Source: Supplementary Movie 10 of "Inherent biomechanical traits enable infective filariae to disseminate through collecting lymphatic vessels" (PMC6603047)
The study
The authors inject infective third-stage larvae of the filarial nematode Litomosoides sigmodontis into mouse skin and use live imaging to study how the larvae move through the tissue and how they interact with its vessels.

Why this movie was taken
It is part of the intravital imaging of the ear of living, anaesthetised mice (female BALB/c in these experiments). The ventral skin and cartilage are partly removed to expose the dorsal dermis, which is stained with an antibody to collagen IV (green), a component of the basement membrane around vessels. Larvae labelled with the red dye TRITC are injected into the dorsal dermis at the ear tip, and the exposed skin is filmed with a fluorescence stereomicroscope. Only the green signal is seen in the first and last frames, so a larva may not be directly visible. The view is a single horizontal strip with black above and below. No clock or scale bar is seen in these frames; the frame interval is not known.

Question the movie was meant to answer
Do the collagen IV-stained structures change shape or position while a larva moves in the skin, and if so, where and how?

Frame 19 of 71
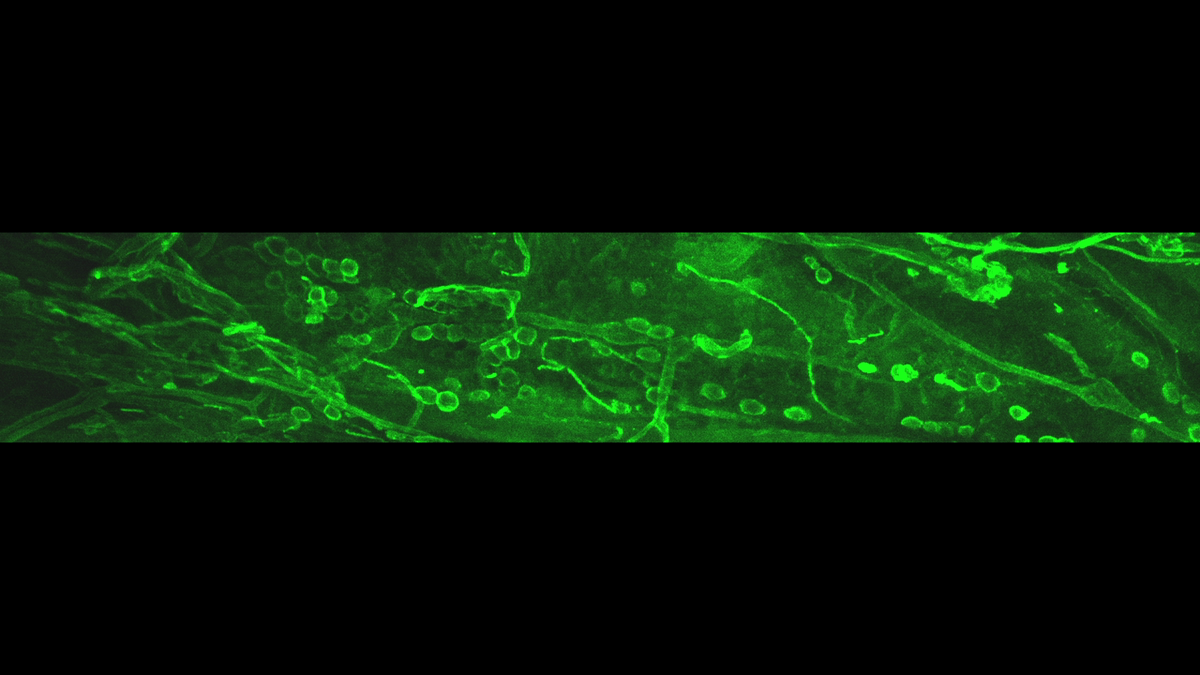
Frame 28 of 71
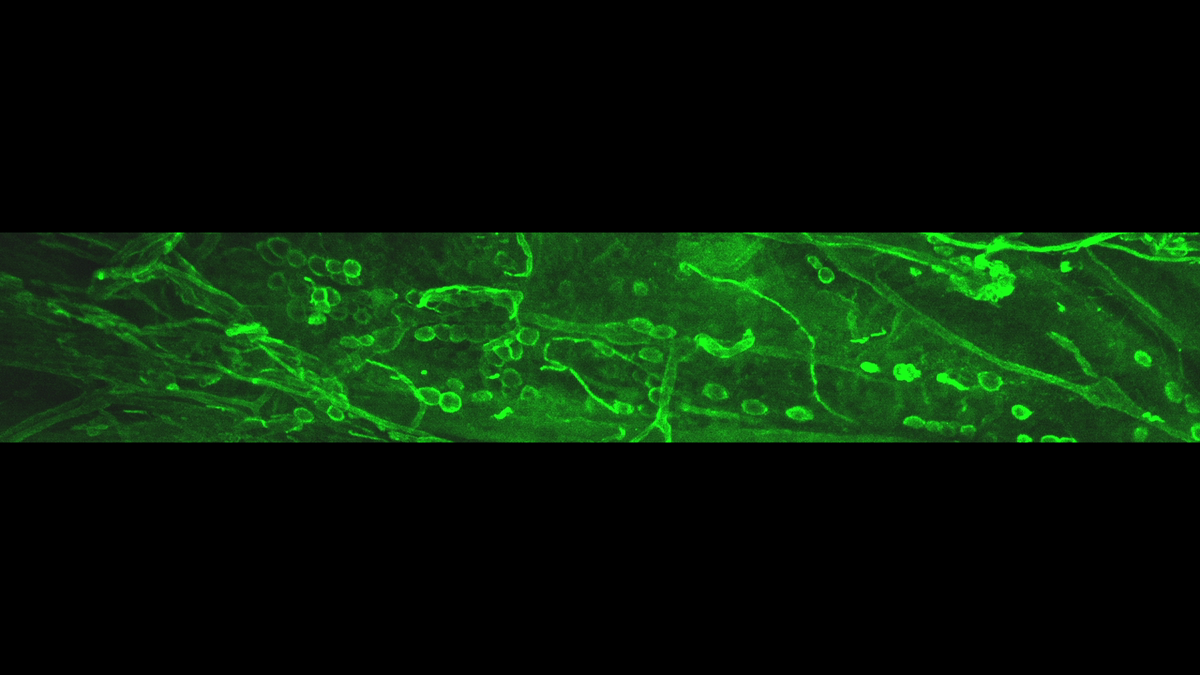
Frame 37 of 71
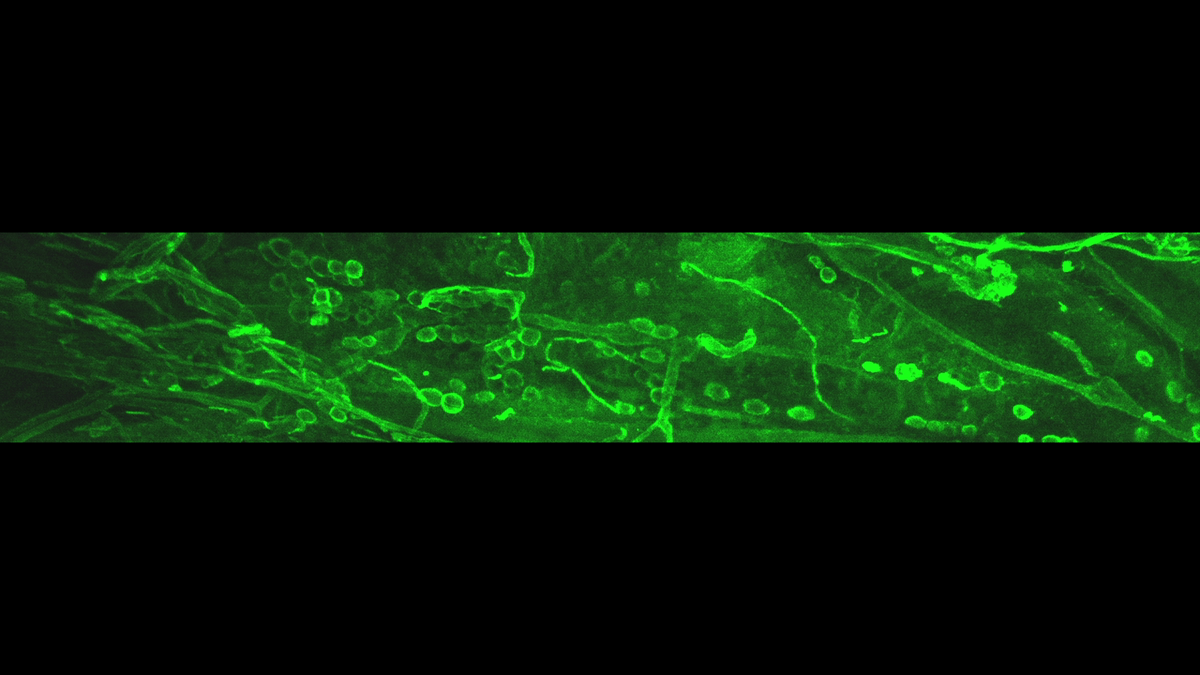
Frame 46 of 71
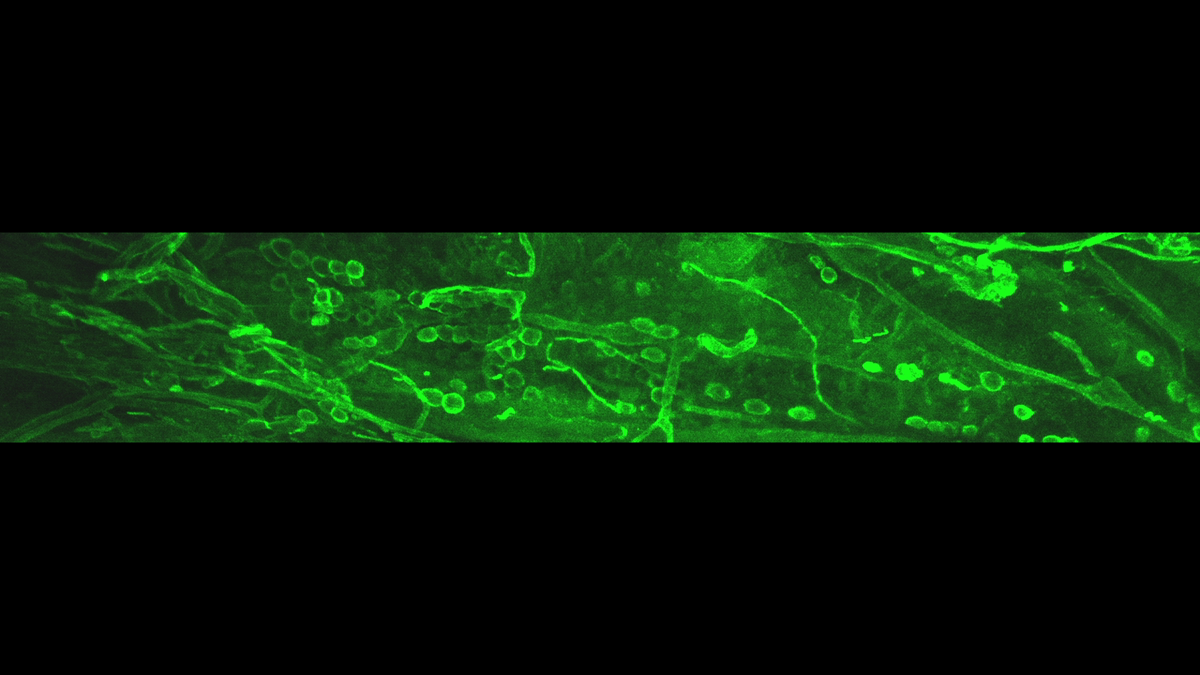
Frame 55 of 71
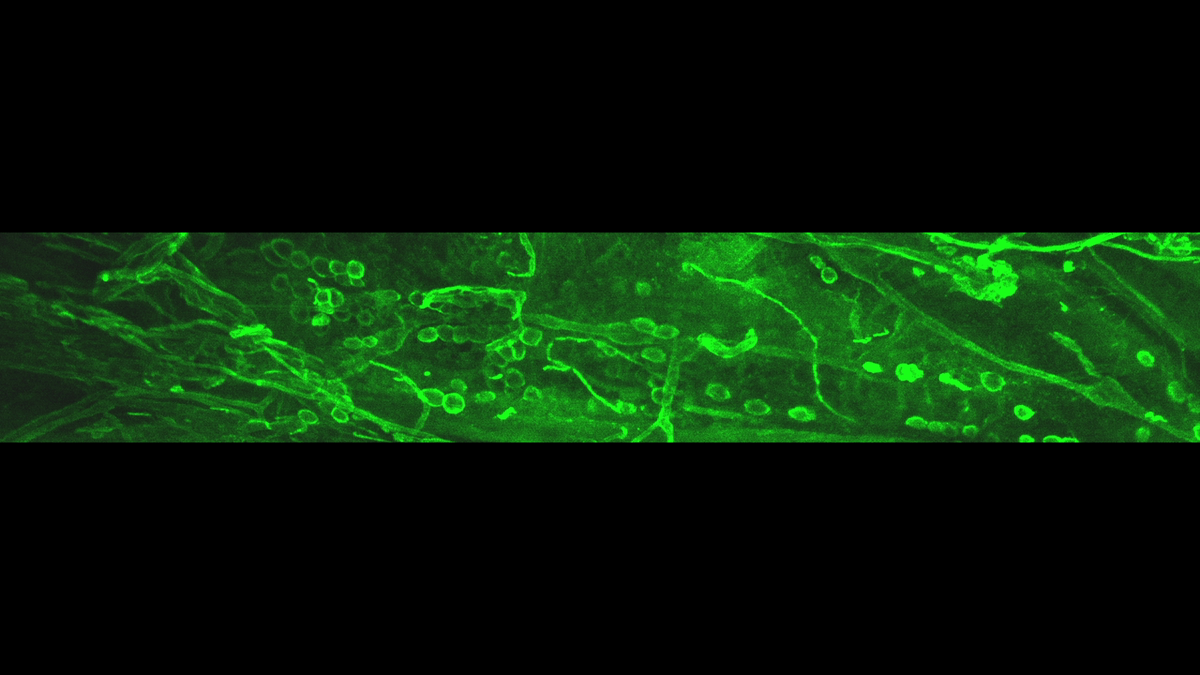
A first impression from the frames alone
When the larva coils round a ring, the band edge yields but the ring does not. In the paired TRITC recording the larva coils round the ring at frame 33. The band edge is then displaced by about 8 to 9 µm, half of that remains at frame 34, and none is measurable at frame 35, while the ring keeps its outline (earlier measurements in the notes). One coil loads two neighbouring structures with very different results. Inference: the ring acts as a firm post, and the band edge is a slack, weakly tethered wall, as expected of a thin-walled vessel or a fascial cleft. That would give the larva a fixed object to push against and a soft side to open, so it could move by obstacle-aided undulation without digesting matrix. The intermediate value at frame 34 could be viscoelastic recoil or a body still pressing.

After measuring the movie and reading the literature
Larva bulges its lymphatic vessel; overlying ring stays
In one recording, a worm larva travelling inside a lymphatic vessel coils at a branch point and pushes the vessel wall out by about 10 µm, while a fat-cell-like ring that it passes across in the image does not move, probably because the ring lies at another depth and carries no load.

The observation stands for one larva, one coil and one ring; the mechanism does not. Untested and untestable here are the ring's depth, any force or stiffness, and recoil faster than the 21 s frame interval.

Movie 10 is the collagen IV channel of Movie 9, and the two can be overlaid exactly. In frame 33 the trailing part of the larva forms a loop that encloses a bright adipocyte-like ring in projection. The lower edge of the pale band there moves out by 10-12 µm, is still 7.5-9.4 µm out in frame 34, and is back in frame 35. The ring's centroid shifts by no more than about 0.5 µm and its outline is unchanged, although implanted shifts of 1.25 µm are recovered.

The ring cannot be taken as a post. In two of the three frames before the coil (30 and 32) the larva's centreline passes diagonally through the ring's interior without moving it. That is hard to reconcile with a solid body in the same plane, so the ring probably lies above or below. In frame 31 the body arches along the ring's upper edge, as it might round a post, so the case is strong but not complete. Stillness of a structure not shown to be loaded says nothing about its stiffness.

Nor is the larva in interstitium. Fig. 2c of the paper prints this coil at 4'30'', on the band that the authors masked as a lymphatic collector, at a side branch; Fig. 2e gives the confocal path with valves, and Fig. 1d-g shows other larvae looped or coiled inside collectors. The band edge is the vessel wall, pushed from within.

Frame 34 needs no recoil: a J-shaped piece of body is still there, and wall and body edge agree within 2 µm at all six point-frames measured beside the ring. The agreement is not general. At x=844 in frame 31 and x=856 in frame 33 the wall is out by 6.9 µm with the body 10-12 µm short of it, and at x=872 in frame 34 the wall is back while the body edge is 5 µm out. Neighbouring wall may be pulled along, or the colours were captured at different moments.

The authors report the essential point: the larva uses the collector wall for support, inferred from basement membrane deformation in this movie, which the review file says was added for that purpose. What is left is a number from one site, with no independent repeat in the movies opened. Low novelty.

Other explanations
1. Ring as a firm, load-bearing post in interstitium, slack fascial edge (the reader's reading). For: loop encloses the ring in frame 33; arch over its top in frame 31. Against: centreline crosses its interior in frames 30 and 32 with no shift; paper places the larva in the collector. About 0.04.
2. Ring touches the outside of the vessel and indents it, so the bend catches there. For: coil forms at that spot. Against: two unhindered crossings. Not excluded without optical sections. About 0.08.
3. Measurable viscoelastic recoil in frame 34. For: intermediate value; at x=861 the wall is 1.9 µm beyond the body edge. Against: body still at the wall at all three points; wall back in frame 35. About 0.1.
4. Drift, focus or bleed-through. Against: paired local loss and gain, quiet far field, no matching green excess under the body. About 0.02.

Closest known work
PMC6603047 (opened, source; nearest): same event, movie and push-off idea. Left over: the µm values, their timing, and the ring as a still reference.
PMC6978462 (opened): same group and stain; larvae inside and around collectors; no measured wall displacement in the passages read.
PMC2430527 (opened): C. elegans pushes off rigid posts; general idea behind the reader's inference, but here no post is shown to bear load.
PMC4238983 (opened): in-vitro Brugia malayi L3 migration; remarks that collecting lymphatics are large enough to hold the worm and thin-walled; no wall deformation in the passages read.

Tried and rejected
Fixed-column peaks for the wall failed at x=866-874, where the bright ring dominated. In a check the same wall survey again locked on the ring at x=862 and 864 (no-body median -10 µm), so those rows are void; the values used come from the peak lists in a check. x=858 (double peaks) and x=872 (weaker, 5.6 and 0.6 µm in frames 33 and 34, the latter with the body edge at 5.0) were left out of the main figures; x=872 lies at the edge of the bulge and at frame 34 does not follow the body. Unscaled alignment failed. Upstream statistics for frames 26-29 are limited by residual drift: near and far changes are alike, and in frame 28 far exceeds near (0.0092 against 0.0074); only the maps were used there. My first statement that the body crosses the ring in frames 30-32 was too wide: it holds for 30 and 32. The 134-155 of 528 px overlap in a check used a mask that included wall and is replaced by 81-87 of 154 px. Movie 6 maps gave noise only. Five literature searches found no separate measurement.

